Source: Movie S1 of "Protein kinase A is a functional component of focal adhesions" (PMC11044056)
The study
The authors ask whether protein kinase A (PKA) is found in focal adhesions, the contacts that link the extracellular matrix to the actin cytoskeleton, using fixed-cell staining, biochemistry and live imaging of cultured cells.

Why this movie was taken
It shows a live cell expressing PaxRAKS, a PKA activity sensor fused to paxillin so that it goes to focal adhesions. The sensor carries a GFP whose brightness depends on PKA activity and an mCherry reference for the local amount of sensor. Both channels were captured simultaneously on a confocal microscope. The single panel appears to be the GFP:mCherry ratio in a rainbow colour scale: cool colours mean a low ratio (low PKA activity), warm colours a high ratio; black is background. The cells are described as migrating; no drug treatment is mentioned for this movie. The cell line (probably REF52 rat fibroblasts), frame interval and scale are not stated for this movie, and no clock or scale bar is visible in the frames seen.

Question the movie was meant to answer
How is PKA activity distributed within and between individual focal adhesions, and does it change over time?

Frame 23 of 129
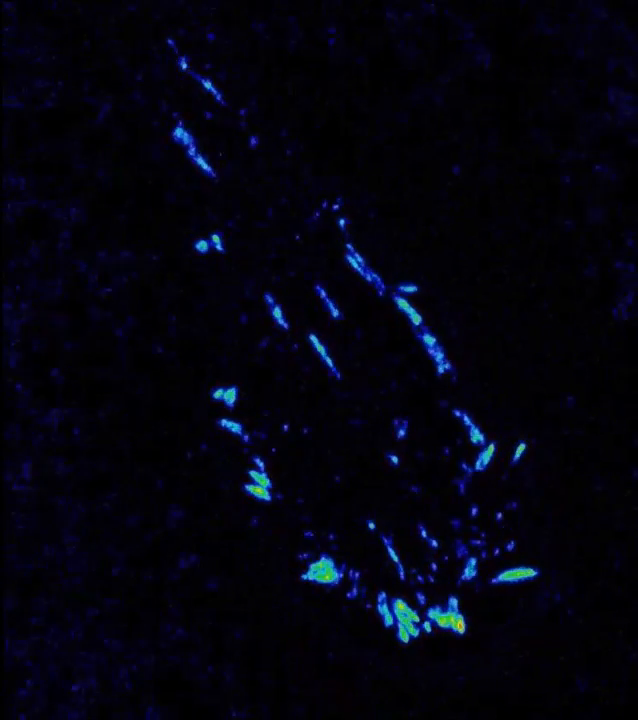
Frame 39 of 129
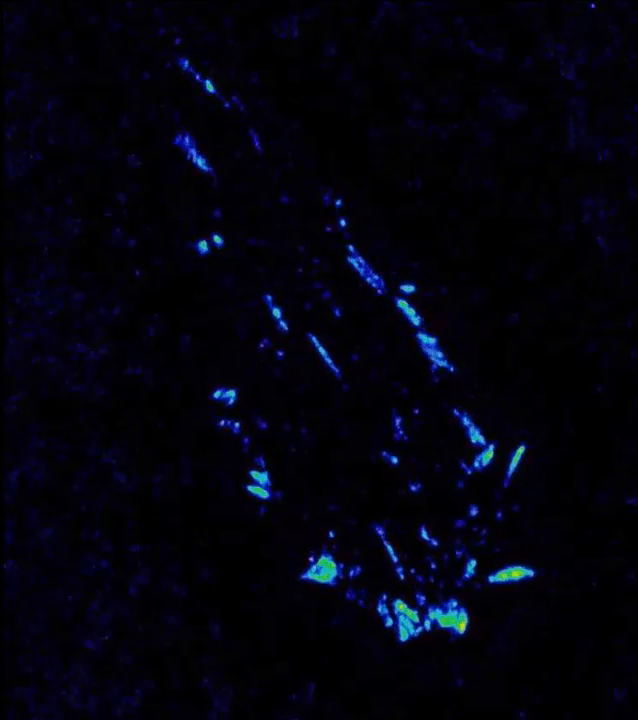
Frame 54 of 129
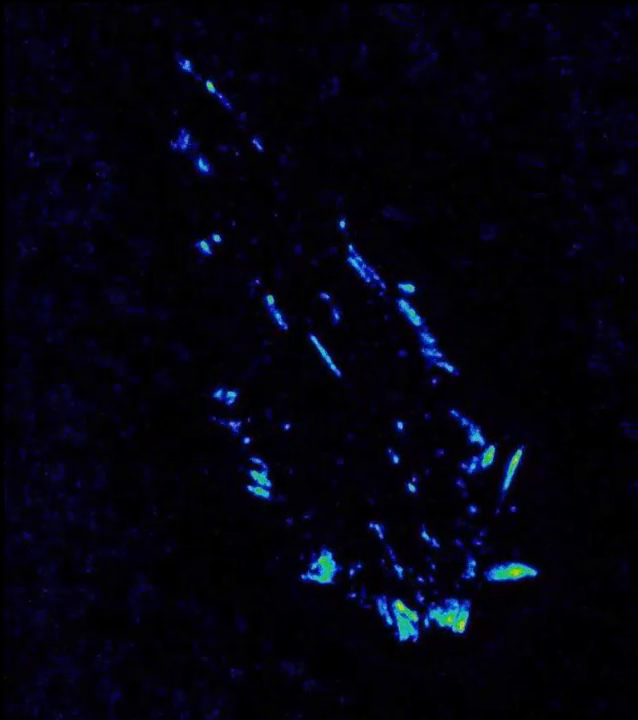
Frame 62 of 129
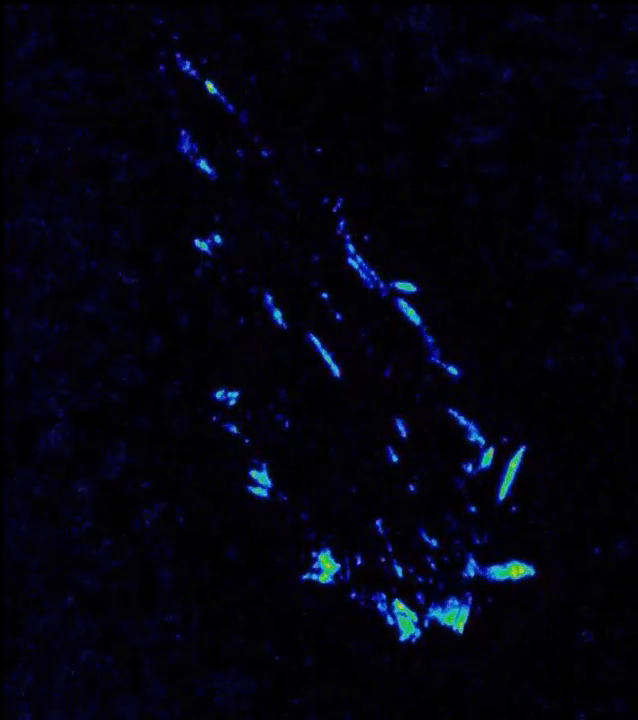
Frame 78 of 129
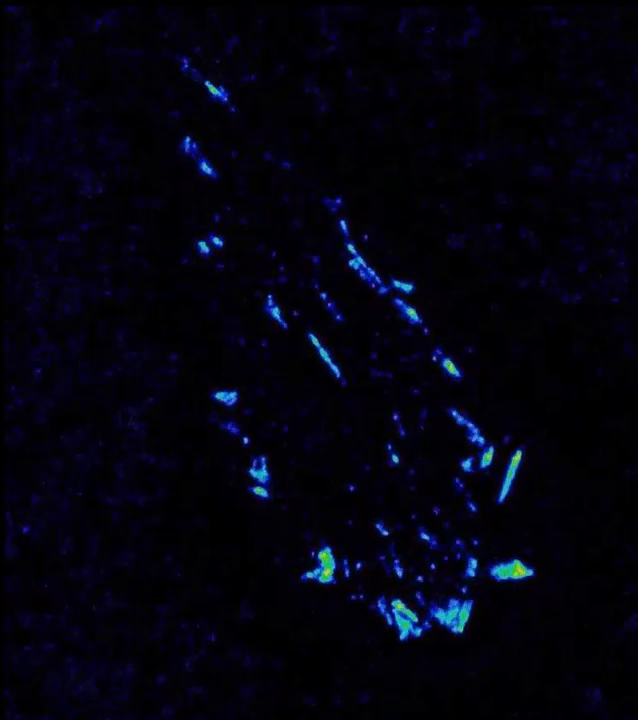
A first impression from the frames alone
One adhesion hollows, opens, shrinks to a hotter bar and regrows as an L without being lost. The contact develops a low-ratio hole (about 39 to 54), opens into a hook (62), narrows to a bar (88 to 95) and rebuilds a foot (110 to 126). Its remaining part grows hotter rather than cooler. Standard accounts describe sliding or end-on disassembly; excavation from inside followed by regrowth on the same remnant, with a new long axis, is less usual. The remnant may be a loaded core with concentrated PKA anchoring or less phosphatase (inference). Loss of low-ratio subunits alone would also raise the mean without changing activity in the survivor.

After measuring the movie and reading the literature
Blocky cell contact loses one side, then regrows
In one crawling cell, one large attachment to the surface develops an off-centre gap, loses its outer side, survives as a narrow bar whose enzyme-activity signal later rises modestly, and then thickens a side-arm that had never vanished.

One adhesion in one cell goes through the sequence; no second case was found. Without the mCherry channel, neither paxillin loss in the hole nor the cause of the heating can be tested.

The shape change itself is real. A broad block develops a dim gap, opens on its outer side, narrows to an upright bar and ends as an L. Its core persists through nearly all of the 87 distinct images. Drift is negligible and focus elsewhere roughly stable.

Three details change the first reading. The hole is not dug from the middle of a solid contact: it is an off-centre dip present by frame 9, deepest near frames 41-45 and open by 54-63. A gap of similar depth separates bars in one neighbouring cluster. The foot is not rebuilt from nothing: the arm dims, never reaches background, and thickens from about frame 110. And heating does not accompany hollowing: compared with the first ten frames, the core is lower at 11-66, no different at 67-80, slightly higher at 81-110 and clearly higher only at 121-129.

The late rise is nonetheless local. It appears in fixed pixels and in hue alone, and is the largest among 12 persistent cores, of which 9 others fall or stay flat. So it is not simply loss of cool pixels or a gain change. The display limits its meaning: signal tracks adhesion width across the cell (rho 0.89). In this adhesion the narrower bar is warmer, but in the bottom clusters area and signal go the other way or are weakly linked.

I tested the more interesting idea that a low early signal foretells loss. It held in this adhesion for one pair of windows (partial rho 0.67), vanished in a later pair (0.00), and failed in one of two other clusters. I therefore lowered its probability to 5%.

The best account is ordinary remodelling of a composite contact, with subunits inferred. The source paper already reports uneven, fluctuating PKA ratio and higher mean ratio in stable adhesions, and mentions failed splitting under PKA inhibition. Its length-based scoring and straight example leave this event undescribed. Movie S2 shows no repeat. Splits and merges are routine in paxillin tracking, and subdomains with different paxillin dynamics are known. What is left as new is one worked example, of modest interest.

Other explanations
1. Display, denoising or abundance dependence of the ratio (about 15% as main cause of the heating; a limit throughout). For: displayed value tracks width across the cell (rho 0.89, n=428 adhesion-frame measurements); images were denoised; how masking or background was handled for this movie was not found. Against: in this adhesion the bar gets warmer as it narrows (r=-0.54).
2. Low PKA activity in a hole that still holds paxillin (about 10%). Possible for frames 9-50, when signal remains well above background. After about 62 the local signal approaches background (0.06 at frame 68), more like loss.
3. Focus or tilt (under 5%). Sharpness elsewhere ranges 0.77-0.93 and is 0.84 or more after frame 10; the hole is local. A small early sharpness rise is against perfect constancy.
4. Global gain drift or bleaching (under 5%). 9 of 11 other cores fall or stay flat.
5. Microtubule-driven sliding disassembly (under 5%). The lower end stays fixed; no microtubule data.

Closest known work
Nearest: PMC11044056 (source, opened). Same movie and sensor; uneven, changing PKA ratio within adhesions and higher mean in stable ones. New here: only the description of this one adhesion's gap, narrowing and regrowth, with the fixed-pixel time course.
PMC3136503 (opened passages): adhesion splits and merges are routine in paxillin tracking; no PKA and no hole.
PMC6686007 (opened passages): subdomains of one adhesion differ in paxillin dynamics; different kinase, no shape sequence.
PMC11217342 (opened passages): microtubule-triggered sliding disassembly; differs because this remnant's lower end stays put.
The source's reference 50 on longitudinal splitting was not found in the open search and not opened.

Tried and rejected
Tested after the check: does low early value predict later loss? Frames 9-36 to 67-96, interior pixels, partial on edge distance: target 0.67, bottom-left 0.35 (only 1% of interior lost), bottom-right -0.06. Frames 39-62 to 97-129: target 0.00, bottom-left 0.47, bottom-right -0.14. So one clear case in three clusters, not kept in the later window; pixels are not independent. Three smaller regions could not be tested.
Area against 90th-percentile signal over time is -0.15 in the target but 0.59 and 0.22 in the bottom clusters, so the 'narrower is warmer' pattern is not general.
Also rejected: drift or focus; survivor-mean artefact; excavation from a solid centre and regrowth from nothing; heating in step with excavation. A hue reference placed off the young adhesion in a check was discarded. Searches found no closer open case.

